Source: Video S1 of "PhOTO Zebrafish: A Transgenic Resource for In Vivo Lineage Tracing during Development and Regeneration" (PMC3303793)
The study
The authors made transgenic zebrafish lines in which all cells carry a blue fluorescent protein and the green-to-red photoconvertible protein Dendra2, one on membranes and the other in nuclei. Illumination at 405 nm turns Dendra2 red in chosen cells, so that they can be followed among their neighbours.

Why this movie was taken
It demonstrates nuclear tracking in the PhOTO-N line. A live heterozygous F1 embryo is seen from the animal pole, from late gastrulation (>80% epiboly) to early segmentation. Three cells were photoconverted at the start: two in the enveloping layer (EVL) and one in the epiblast. Panels: A, membranes (memb-Cerulean, called blue, appears cyan); B, unconverted nuclei (H2B-Dendra2, green); C, photoconverted nuclei (red), segmented so that only the selected signal is shown; D, merge. Confocal maximum projections of the first 10.5 µm in depth. The printed clock runs from 00h:00m to 05h:56m; about 10 time points, so roughly 40 min apart (inferred). Scale bar 50 µm.

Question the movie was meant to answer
What do the marked cells do over these hours, in the context of the surrounding cells?

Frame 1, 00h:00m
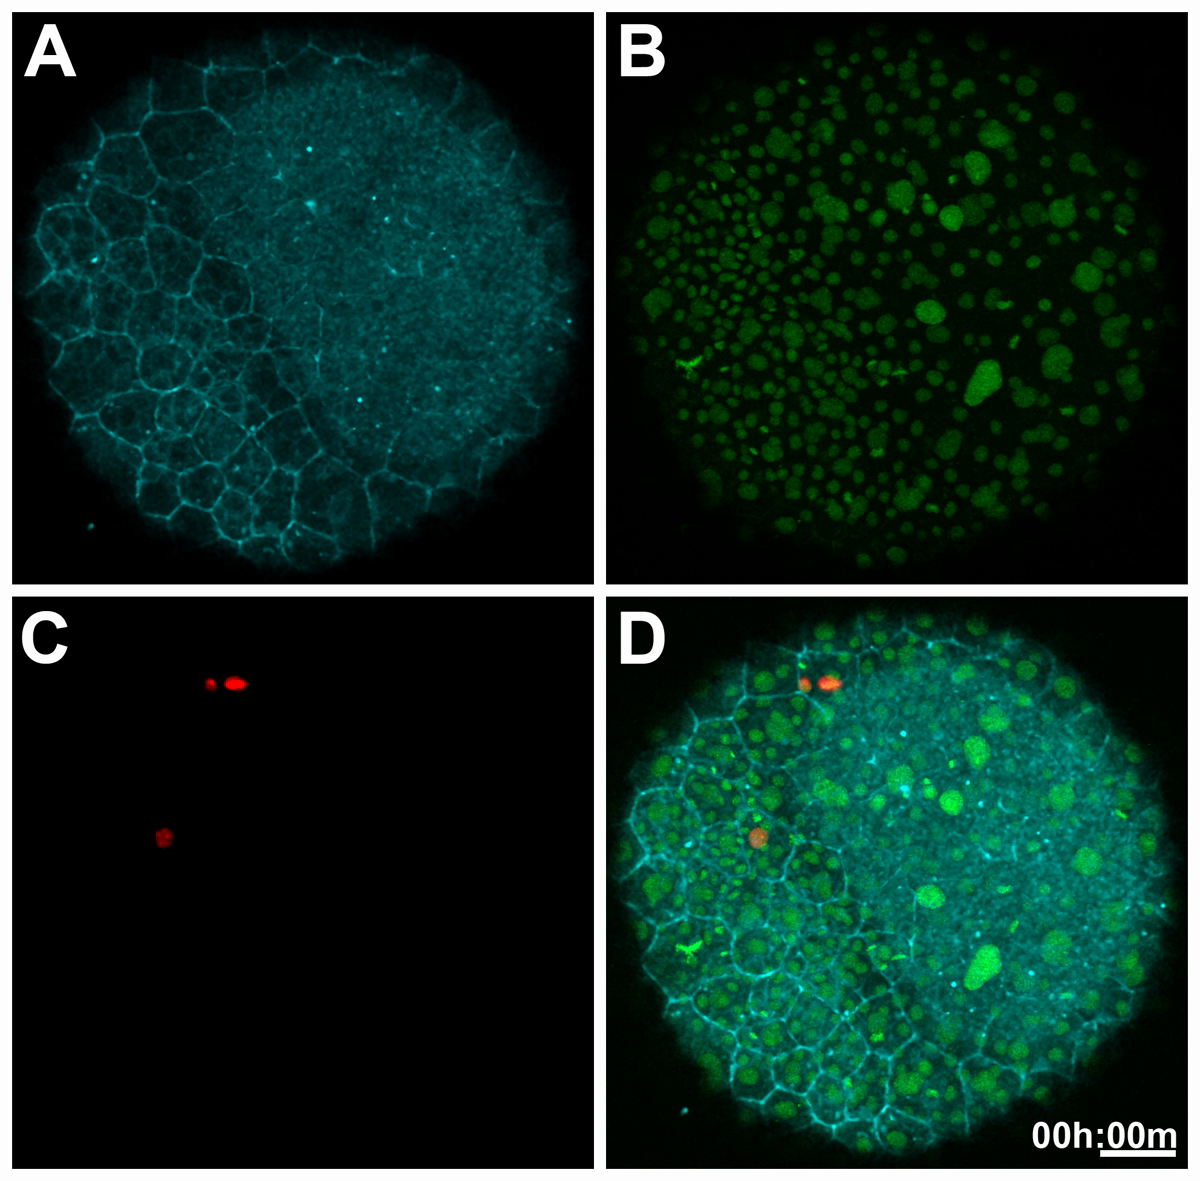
The zebrafish embryo is finishing gastrulation, with a thin epithelium, the EVL, stretched over the deep cells that will form the body. EVL cells are broad and flat, seal the embryo and help pull the tissue over the yolk; they normally give rise to periderm. Epiblast cells beneath are smaller and motile and form ectoderm, including the nervous system.

Both layers appear in this projection: memb-Cerulean outlines polygonal EVL cells about 50 µm across, and H2B-Dendra2 shows large, sparse EVL nuclei above many small deep nuclei. The small nuclei crowd on one flank, perhaps where convergence is gathering future neural tissue. Across much of the cap the membrane signal is granular with few clear borders, perhaps apical EVL surface seen face-on or very large cells. Several nuclei there are very large, suggesting polyploidy. Compact chromatin bars show ongoing divisions, and one branched figure suggests a multipolar mitosis.

Three nuclei carry converted Dendra2. By size, the large elongated one and the isolated round one are probably EVL, and the small one beside the former epiblast. Because histone is stable and passes to daughters, the mark can reveal division, and whether cells in these stacked layers travel together or slide apart.

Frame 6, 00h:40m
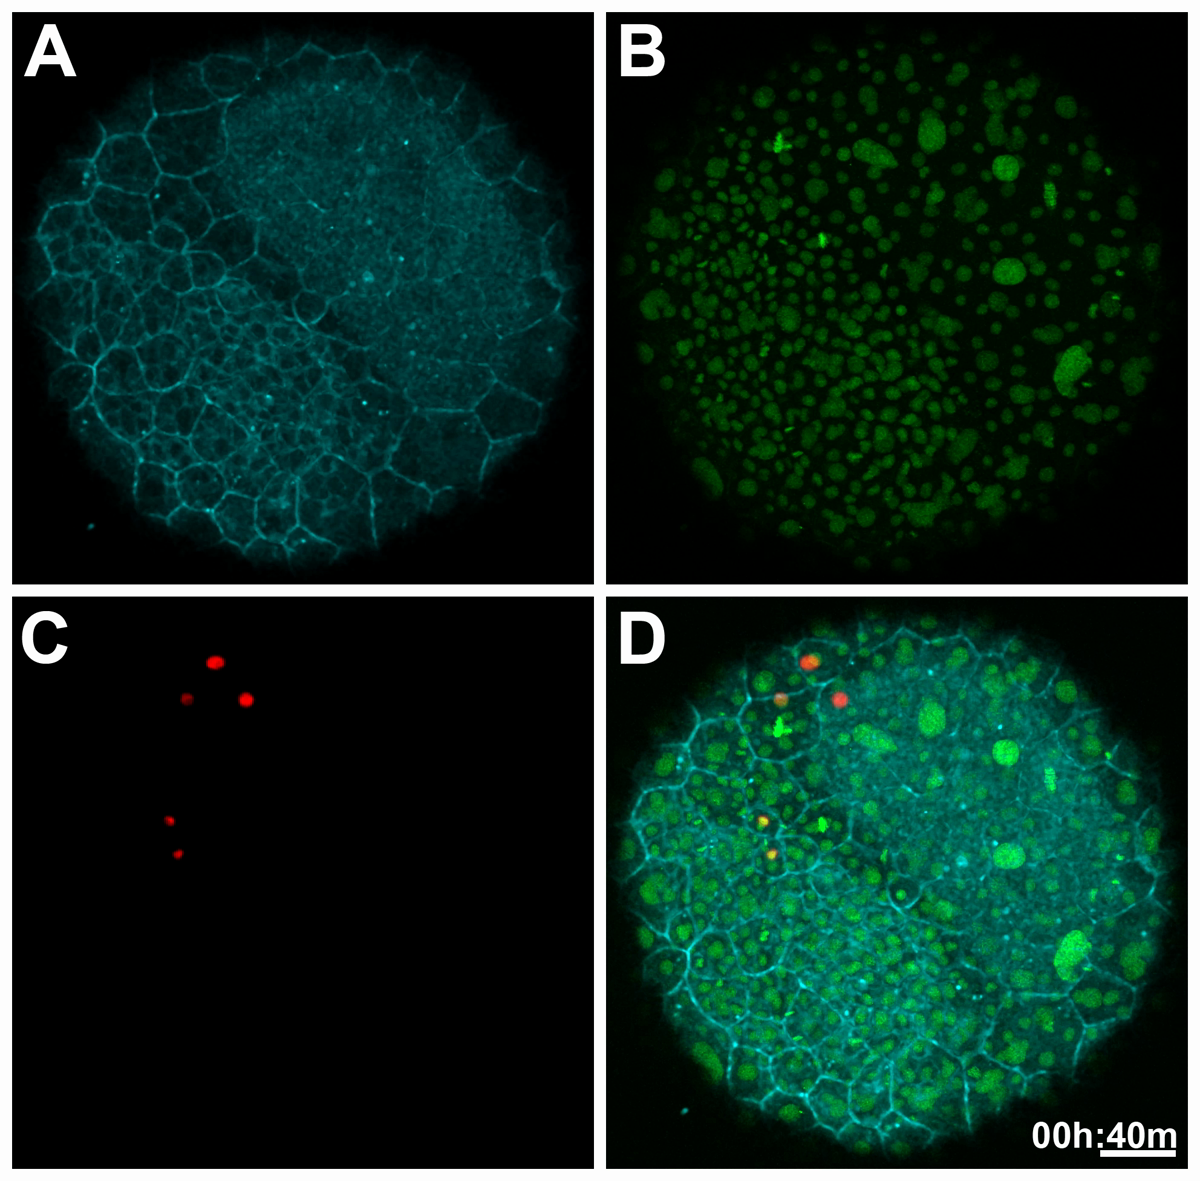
Both marked EVL cells have apparently divided, and the epiblast cell has slipped out from beside them, so three converted nuclei are now five. The brighter upper mark has become two round, decondensed nuclei about 32 µm apart, on either side of a memb-Cerulean border, which suggests cytokinesis is complete. The lower pair is small and compact with concentrated H2B-Dendra2, so this division is probably more recent and its chromatin still condensed. Each pair stays centred near its parent's site, as expected in a cohesive epithelium. The dim epiblast nucleus remains single and has moved nearly 20 µm, evidence that deep cells slide beneath the EVL.

Unmarked EVL cells do not always split in two. Where the branched figure stood, three bordered cells with one round nucleus each now meet at a point, as tripolar cytokinesis would leave them. A second three-armed figure has formed in a large EVL cell beside the marked epiblast nucleus.

The small-cell mesh has widened beneath the EVL borders. In transmitted light of the same embryo (Video S2) its leading edge has advanced about 65 µm, so deep tissue is moving in, probably the front of the forming head.

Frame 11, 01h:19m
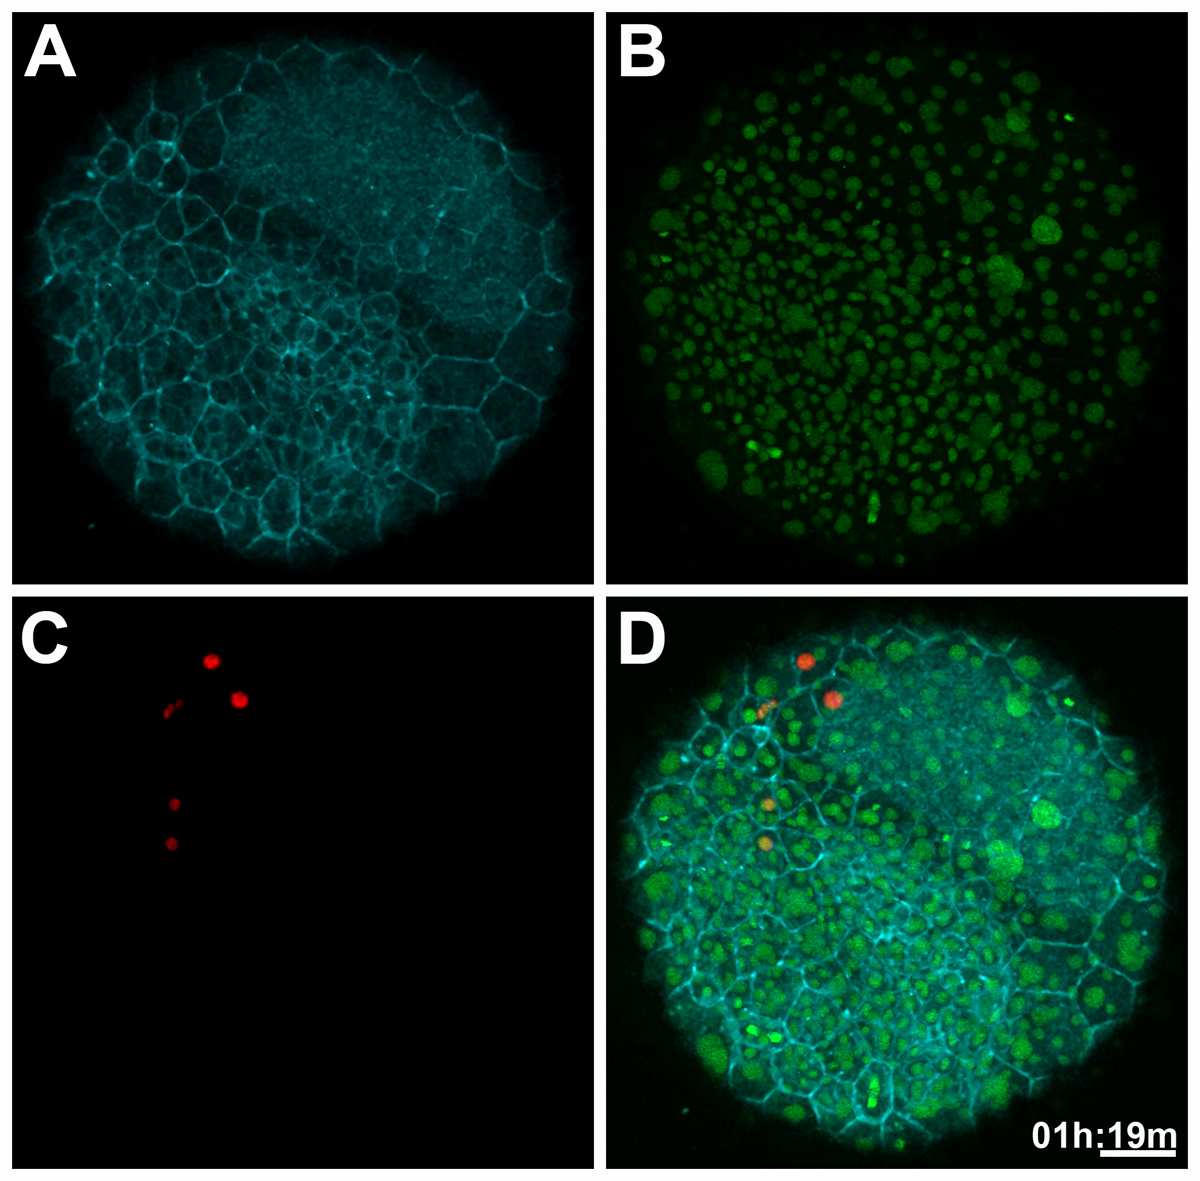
The marked epiblast cell has most likely just divided, while the marked EVL cells have left mitosis. The epiblast mark has moved another 12 µm and is drawn out into a beaded streak about 17 µm long; the authors' segmentation of the same moment (Video S2) counts two nuclei there, about 12 µm apart. Its chromatin is not conspicuously bright, which suits daughters just after mitosis, although the streak alone could also be a nucleus squeezing between neighbours or fragmenting.

The lower EVL daughters have decondensed into larger, dimmer round nuclei about 27 µm apart with a memb-Cerulean border between them, so this later division now appears complete. Both have shifted about 8 to 12 µm toward the upper pair, whose sisters remain about 32 µm apart, as expected of junction-bound epithelial cells.

Unmarked cells keep dividing, with a metaphase-like bar in one EVL cell and a close chromatin pair nearby. The three-armed figure beside the epiblast mark is gone, and several small, rounded cells with single nuclei now lie around a dense knot of membrane near its site, so that cell too probably cleaved more than two ways. The small-cell mesh has pushed about 40 µm further beneath the cap, its edge matching the advancing deep tissue.

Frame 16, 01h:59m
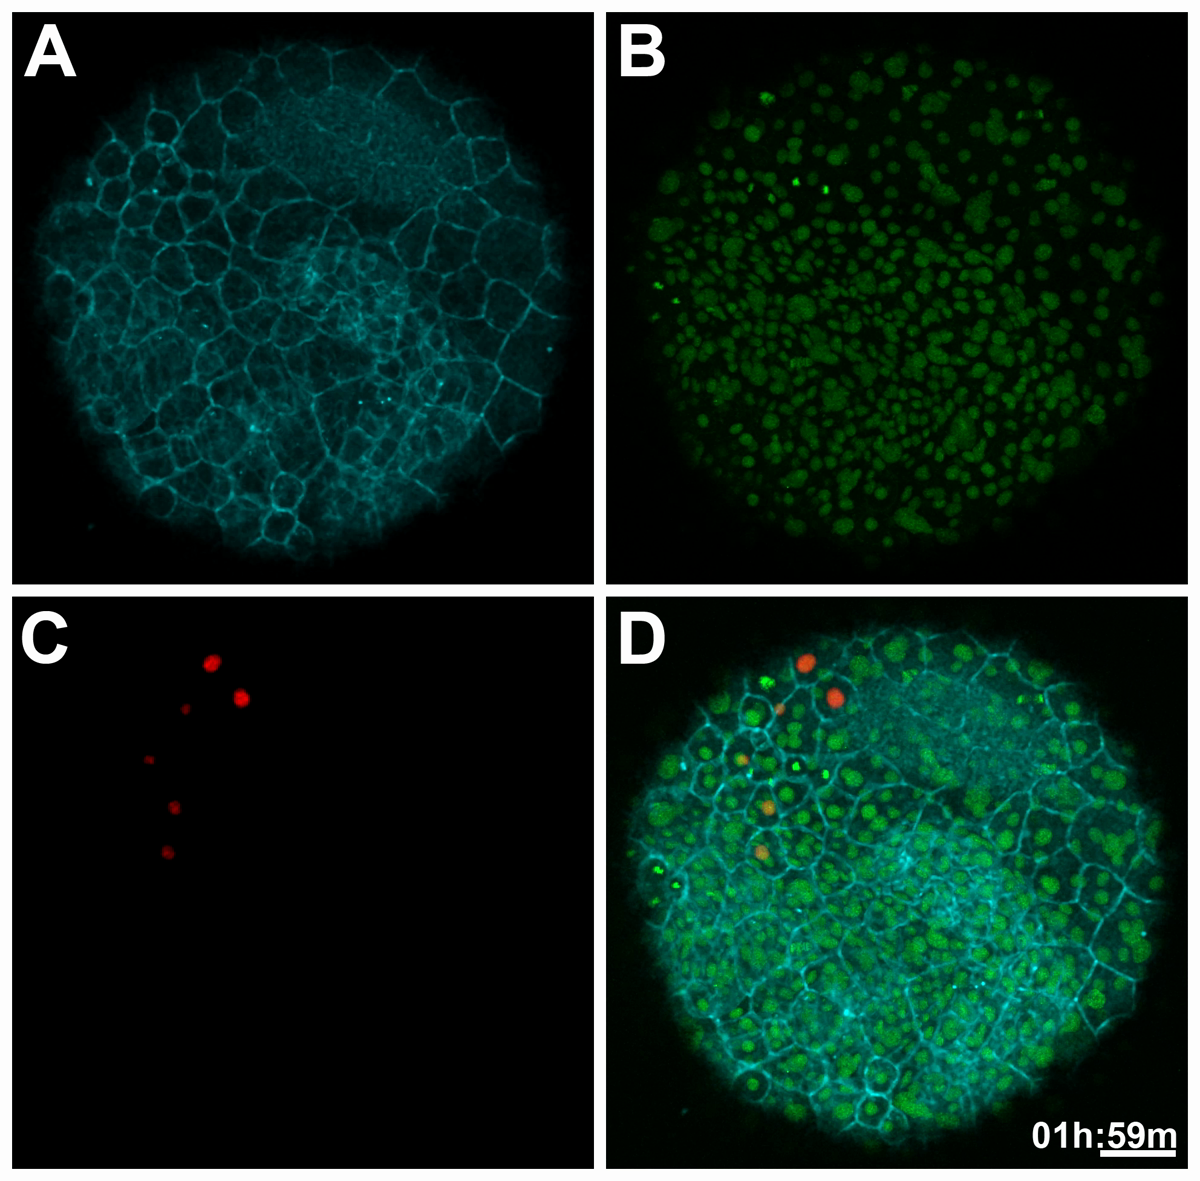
The daughters of the marked epiblast cell have moved apart beneath the EVL, which supports the division suspected before. Two small, dim nuclei, each about half their parent's earlier area in projection, replace the beaded streak, one within 10 µm of its site and the other nearly 40 µm away. The sisters are now about 42 µm apart, and two compact, separate nuclei argue against apoptosis. Deep cells lack the tight junctional sheet of the EVL, so sisters can probably migrate apart between neighbours. The EVL pairs stay near their earlier positions, the upper about 31 µm apart and the lower widened from about 27 to 30 µm.

Unmarked cells are still dividing: paired chromatin plates lie close together on the far side of the cap, and a more separated compact pair sits beside the marked cells. Memb-Cerulean now outlines many more EVL polygons, and the borderless patch has shrunk as its brightest giant nuclei disappeared from view. Division of large EVL cells into smaller ones could contribute, but the small-cell front has also advanced nearly 40 µm, so moving tissue beneath the sheet or a change in focal depth could expose these borders.

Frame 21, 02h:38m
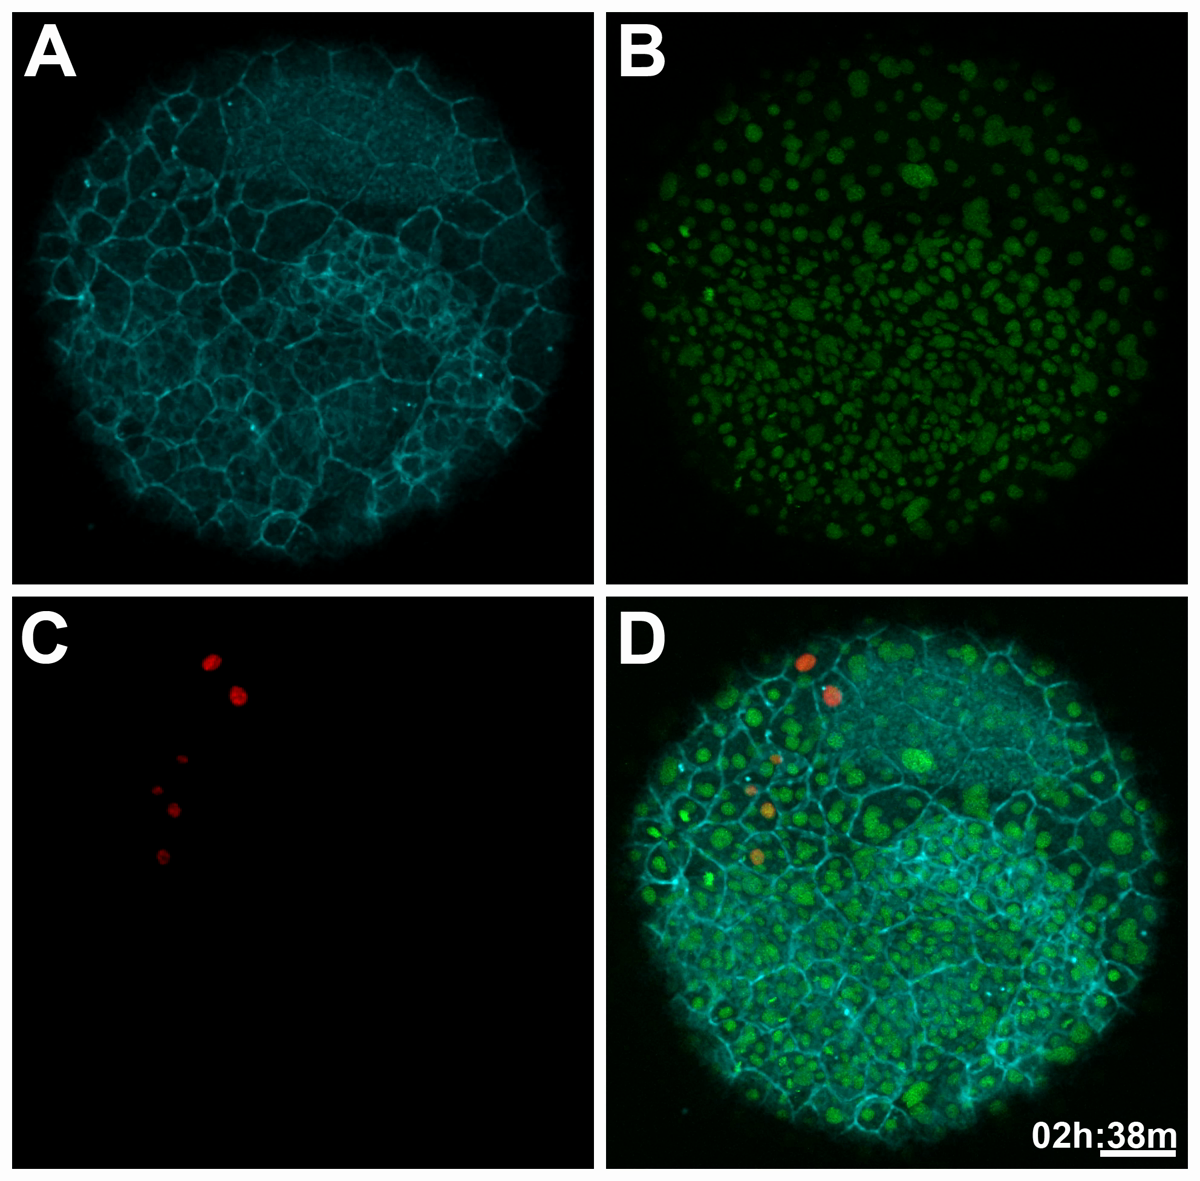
The epiblast daughters are now migrating the same way beneath an EVL that barely moves. Matching each to its nearest earlier position, one has moved about 35 µm and the other about 20 µm, both toward the crowded small-cell field, and one daughter now lies almost beside the lower EVL pair. Their separation has fallen from about 42 to 27 µm, so after parting the sisters joined a shared stream. Convergence toward future neural tissue could drive this, though the movie does not show the axis. The marked EVL sisters have shifted only a few micrometres, and no converted nucleus has divided.

The small-cell front meanwhile advances the other way beneath the sheet, toward the cap's far side, now slowing to about 25 µm in this interval, so neighbouring deep populations are not moving as one.

Compact chromatin near the marked flank shows unmarked cells still in mitosis, while the earlier paired plates there are no longer visible.

Faint memb-Cerulean borders now cross the granular patch, supporting broad EVL surfaces seen face-on. A giant nucleus is again visible at its edge, so tissue or focal shift probably contributed to the earlier disappearances.

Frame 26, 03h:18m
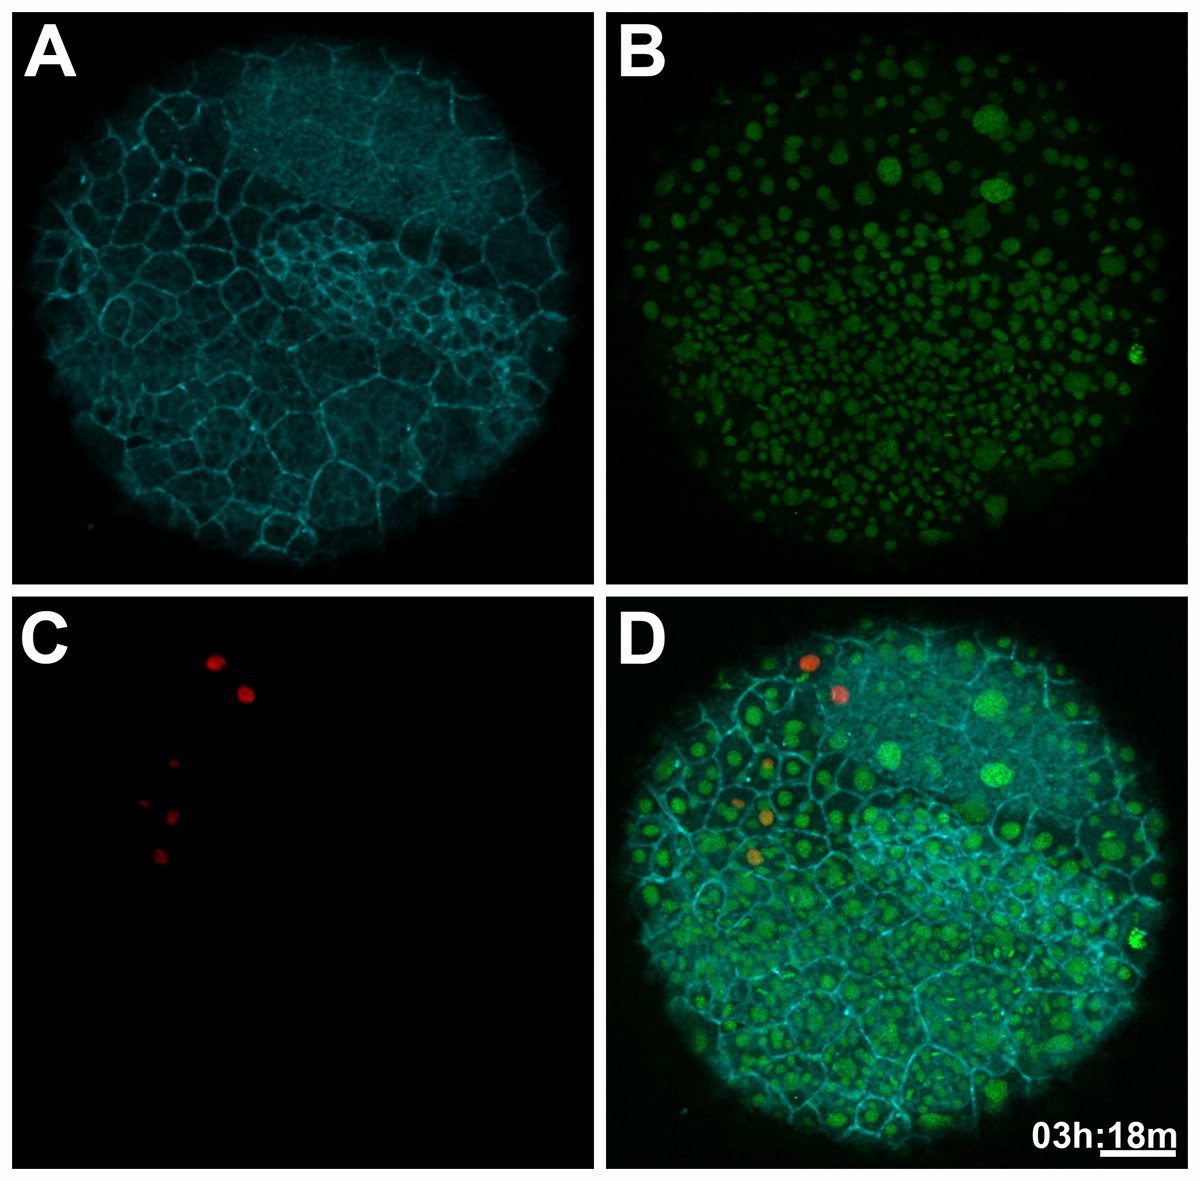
The marked epiblast sisters have slowed and are drifting apart again while the EVL above them holds still. One moved about 6 µm and the other about 12 µm, against 35 and 20 µm in the last interval, and their separation rose from about 27 to 33 µm. This looks more like easing neighbour exchange than a steady stream. All six converted nuclei persist undivided, and both EVL pairs shifted 5 µm or less.

Division continues in both layers. Thin chromatin bars and closely paired plates are scattered through the crowded small-cell field, probably epiblast cells in metaphase and anaphase. A large, lumpy chromatin mass at the cap's edge is probably a big EVL cell in early mitosis.

Three giant nuclei, some 20 µm across, now lie in the granular patch beneath faint EVL borders. They may belong to polyploid EVL cells, since large bordered EVL cells earlier formed branched mitotic figures and split more than two ways. They could instead be yolk syncytial nuclei, which are large and share one cytoplasm, seen through thin overlying tissue; a projection does not give their depth.

